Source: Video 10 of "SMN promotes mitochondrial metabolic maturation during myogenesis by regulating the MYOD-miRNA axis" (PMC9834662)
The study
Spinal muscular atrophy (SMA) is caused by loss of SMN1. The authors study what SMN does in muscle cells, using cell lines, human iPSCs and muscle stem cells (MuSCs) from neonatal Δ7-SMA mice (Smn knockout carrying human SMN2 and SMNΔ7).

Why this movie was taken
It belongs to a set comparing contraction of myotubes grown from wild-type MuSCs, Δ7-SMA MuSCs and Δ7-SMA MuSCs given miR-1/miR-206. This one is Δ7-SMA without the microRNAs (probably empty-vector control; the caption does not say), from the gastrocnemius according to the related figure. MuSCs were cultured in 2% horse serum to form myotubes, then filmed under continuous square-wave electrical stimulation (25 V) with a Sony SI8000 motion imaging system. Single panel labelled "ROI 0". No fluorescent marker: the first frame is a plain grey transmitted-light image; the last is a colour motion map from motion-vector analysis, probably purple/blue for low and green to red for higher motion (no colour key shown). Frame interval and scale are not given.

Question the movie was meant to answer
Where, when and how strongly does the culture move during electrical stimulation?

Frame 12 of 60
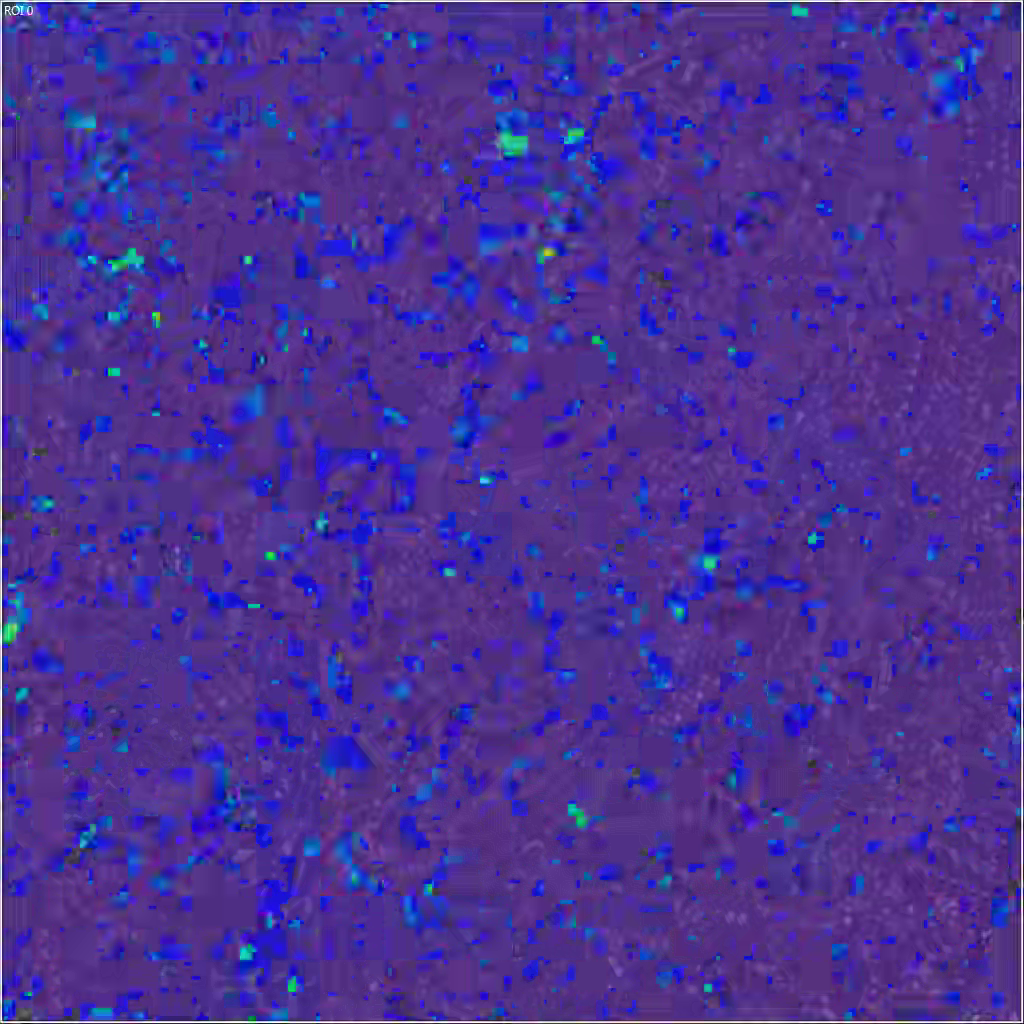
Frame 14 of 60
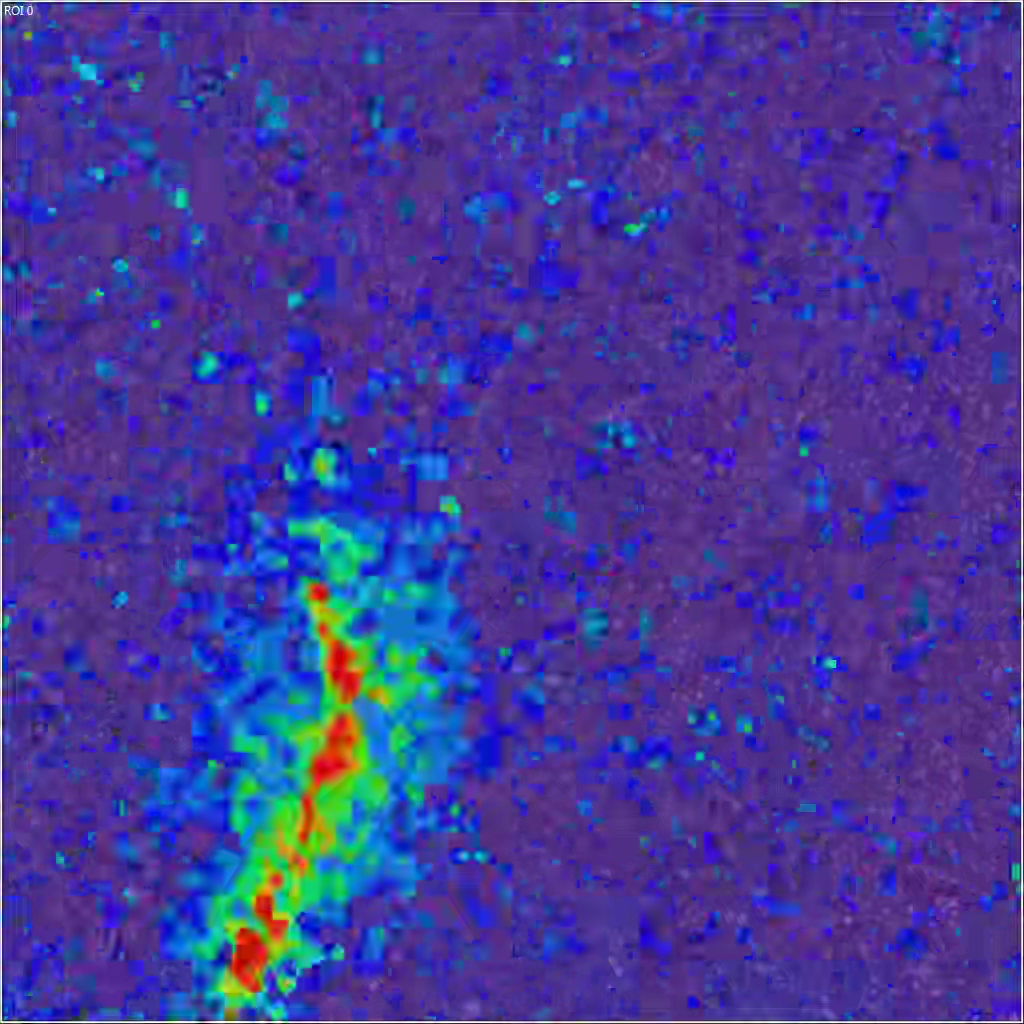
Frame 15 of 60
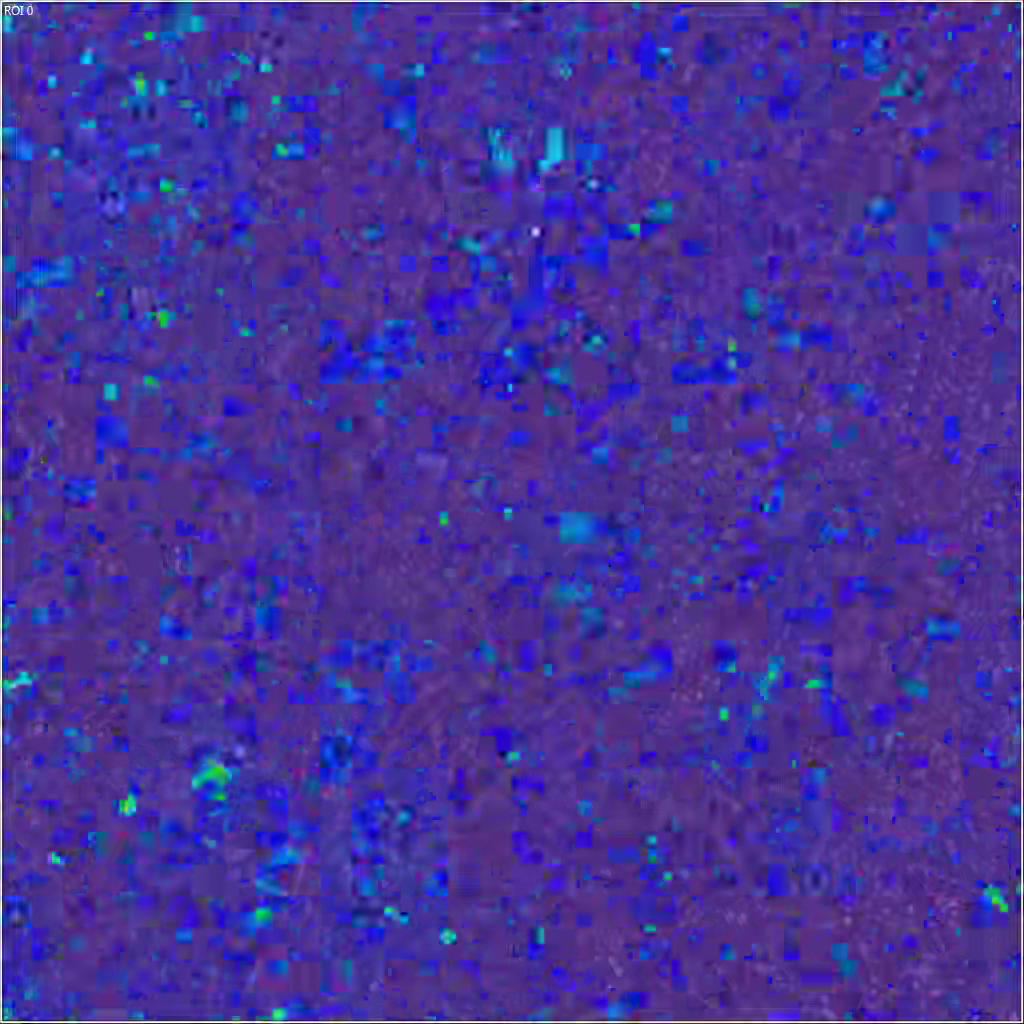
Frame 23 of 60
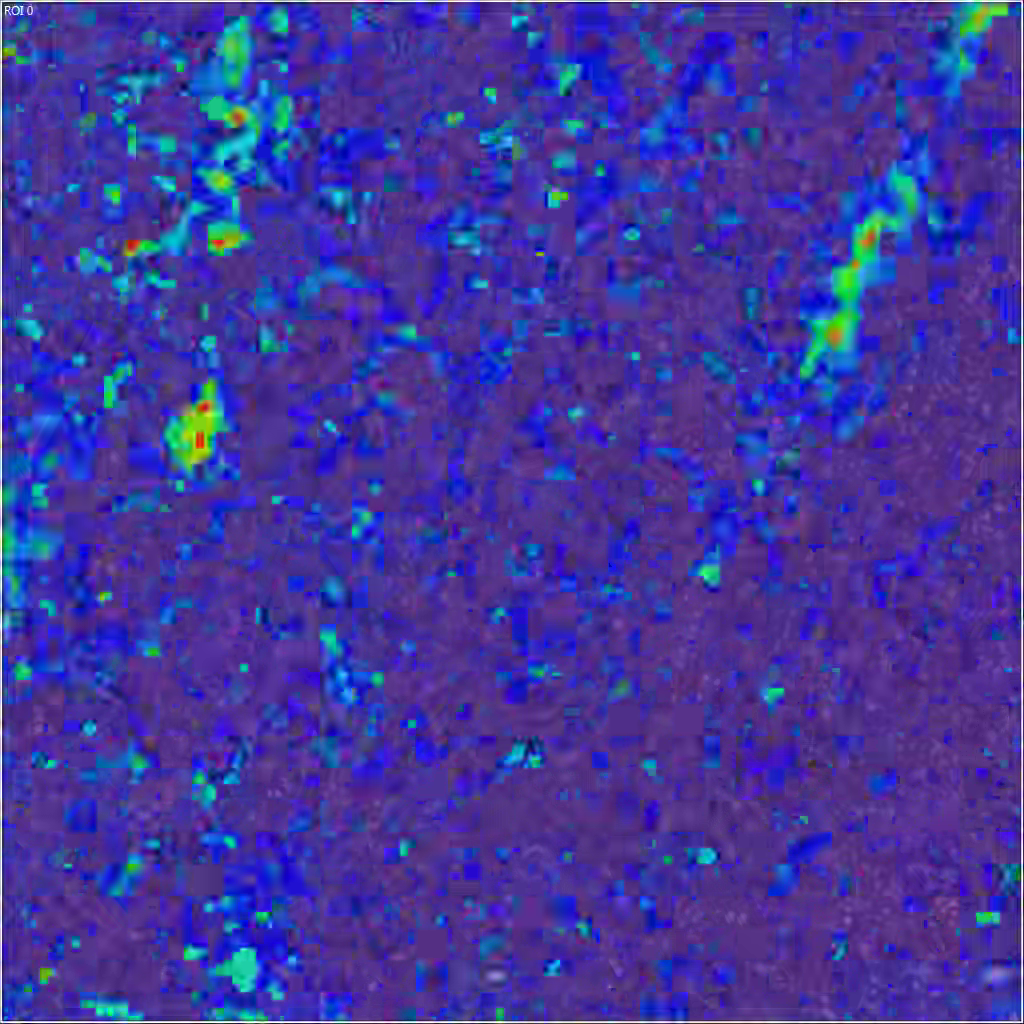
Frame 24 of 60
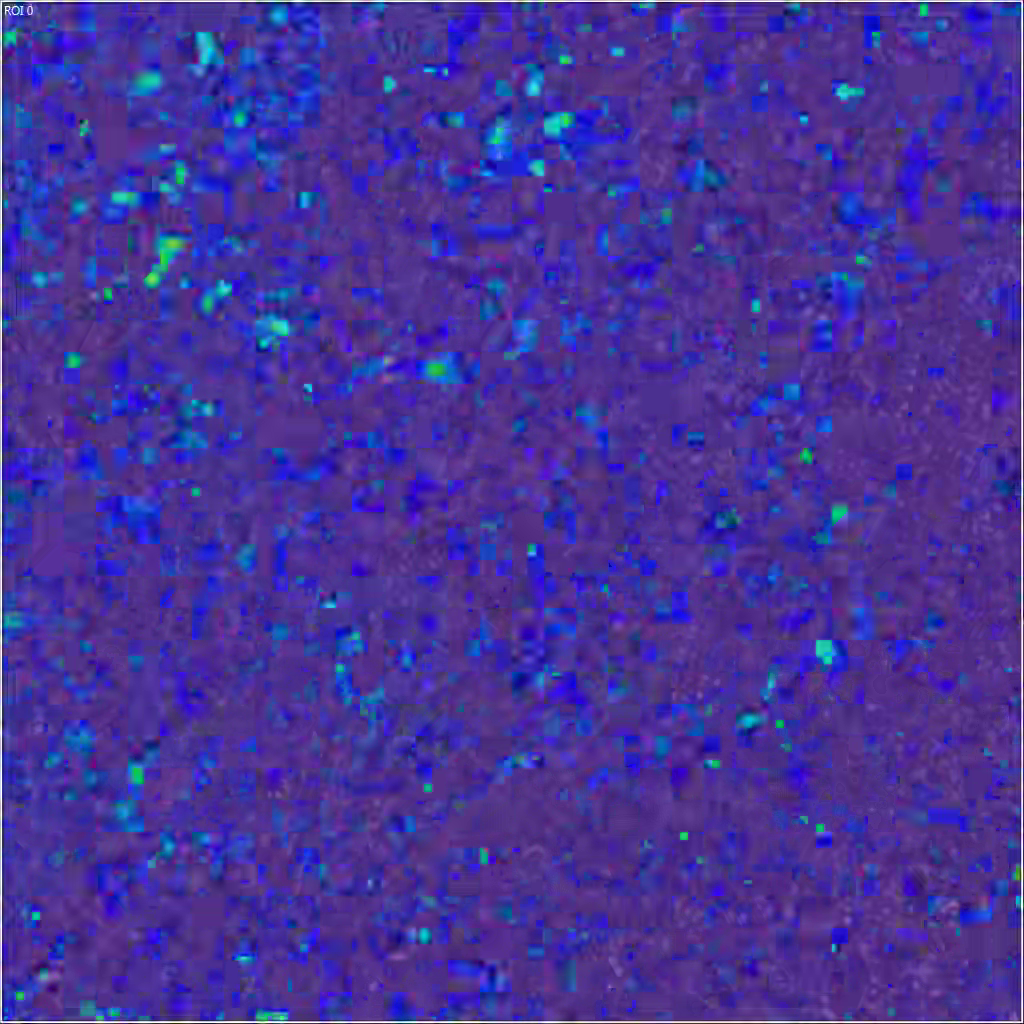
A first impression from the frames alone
The lone contraction drags a wider belt than the pair does in any shared round. Seen: at frame 14 the pair moves alone, with a long fast core and a belt much wider than at frames 5 or 38, the single-frame shared rounds. The trigger may be spontaneous firing. It falls near the middle of the stimulation cycle, so the opposite edge of a square wave is a rival, although no similar event is seen near the middle of the later cycles. Inference: when the broad zone and other myotubes contract too, they may pull against the pair through the shared layer and limit its movement; alone, it may shorten more freely. A longer stretch of the pair, or more cells, may also have fired. A colour scale adjusted per frame could mimic the difference.

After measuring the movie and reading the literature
One muscle bundle twitches alone, with wide halo
Once in this movie a bundle of cultured muscle fibres twitches alone between electrical pulses with an unusually wide halo of motion, but the matching raw movie gives no sign that it moved further or more freely than when the other bundles contract with it.

What could not be tested comes first: the trigger (no stimulator record) and the true displacement in the lone event (Video 9 is compressed). Everything rests on one lone event and four shared rounds in one field.

In a gastrocnemius culture from a severe SMA mouse, three groups of myotubes move together about every 16.5 frames (5, 21, 38, 54). At frame 14, between rounds, a bundle of two converging myotubes moves alone. This is real: the lower-pair signal rises about forty-fold for one frame while other zones stay at background. Its band is 90 px wide at half height against 26-39 px in all four shared rounds. Colour rescaling is unlikely, because frames between events hold almost no red. Nothing comparable occurs at the same phase of later cycles, which argues against the opposite stimulus edge.

The proposed meaning, freer shortening when the others are quiet, is not supported. In the matching raw movie the pair region moved 0.20 px in the lone event and 0.21-0.40 px in shared rounds; tissue 32-80 px beside the axis moved 0.14 against 0.10-0.18 px. The lone figure may be too low, because it follows compression blocks.

Nor does map area measure displacement. The upper zone's coloured area differs about fivefold between rounds, yet its raw displacement is 0.58-0.68 px in all four. In Video 12 a bundle reaches the top colour in all four rounds while its area alternates threefold. Rounds fall half a frame out of step with the export, so the map probably catches successive twitches at different moments (inferred).

This does not explain everything. The pair's half-height width is nearly constant across the four shared rounds, weak or strong, and more than doubles only in the lone event. The raw patch is also wider (172 against 36-48 px), and motion is greatest along the middle of the pair, not at its lower end. A different or longer active segment is therefore a serious alternative, at about 35% against 45% for snapshot effects; restraint by other bundles is left at about 10%.

The paper uses the assay for maximal contraction velocity. Its panels show shared rounds only, and its trace for this condition has off-rhythm spikes without comment in the passages read. The nearest opened study, in heart-cell sheets on the same instrument, already shows motion fields that depend on beat origin and phase (PMC7511828). No similar lone event was identified in three other motion maps. What remains is a single off-rhythm twitch with an unexplained wide field.

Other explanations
(a) A longer or different segment of the pair, or more cells, fired in the lone event. For: stable 26-39 px width in 4 shared rounds against 90 px; wider raw patch; the lone map and raw shift peak along the middle of the pair, shared rounds at the bottom end. Against: one event, raw outline set by compression. About 35%. 
(b) The first reader's proposal: simultaneous contraction of other bundles limits the pair. For: in shared rounds S1-S3 axial displacement is small in the middle and large at the bottom, while the lone event is one-signed and largest in the middle, as opposing pulls could give. Against: in S4 the middle also moves (0.27-0.40 px); pair-box displacement is not lower in any of 4 shared rounds (0.21-0.40 against 0.20 px); belt displacement is about equal. About 10%. 
(c) Opposite edge of the square wave. Against: nothing at the same phase of later cycles, and one bundle only. About 5%. 
(d) Per-frame colour rescaling. Against: almost no red between events. About 3%. 
(e) Bump, focus or spliced frame. Against: local, along the pair, with a counterpart in V9. About 2%. 
Spontaneous or electrical trigger: untested.

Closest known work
Nearest opened: PMC7511828 (passages), SI8000 motion vectors in cardiomyocyte sheets at 150 Hz; motion patterns differ between spontaneous and paced beats and between contraction and relaxation. Same: instrument, and a motion field that depends on origin and phase. Different: electrically coupled heart sheet, not separate myotubes. PMC10427763 (passages): image velocimetry of single optogenetic myotubes, acceleration and relaxation separated; no neighbour-belt comparison in those passages. PMC9834662 (source, opened): off-rhythm spikes plotted, belts not compared. PMC6179271 (passages): SMA myotubes, no comparable mechanics. PMC6695424 (opened, no match to my words). Not opened, abstract only: PMC3534077 (paced C2C12 myotubes), PMC5760720 (spontaneously contracting 2D myotubes, so uninduced twitches as such are known). What is left as new: one lone twitch with a wider motion field than four shared ones, cause untested.

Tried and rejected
First optical-flow run gave no output; replaced by a regularised Lucas-Kanade estimate. Frame differencing of V9 was unusable because compression skips blocks and refreshes whole frames. WT V8: smaller events mostly fall on a regular ~5.5-frame grid, so not counted as lone twitches, though a large event at frame 32 is off that grid and was not resolved. Alignment of map frame 14 with raw frame 16 (1-2 frames late) could not be settled; encoder lag is likely. V4 gave only weak events. I first called the width an artefact; I withdrew this because the pair's half-height width does not vary with sampling phase.

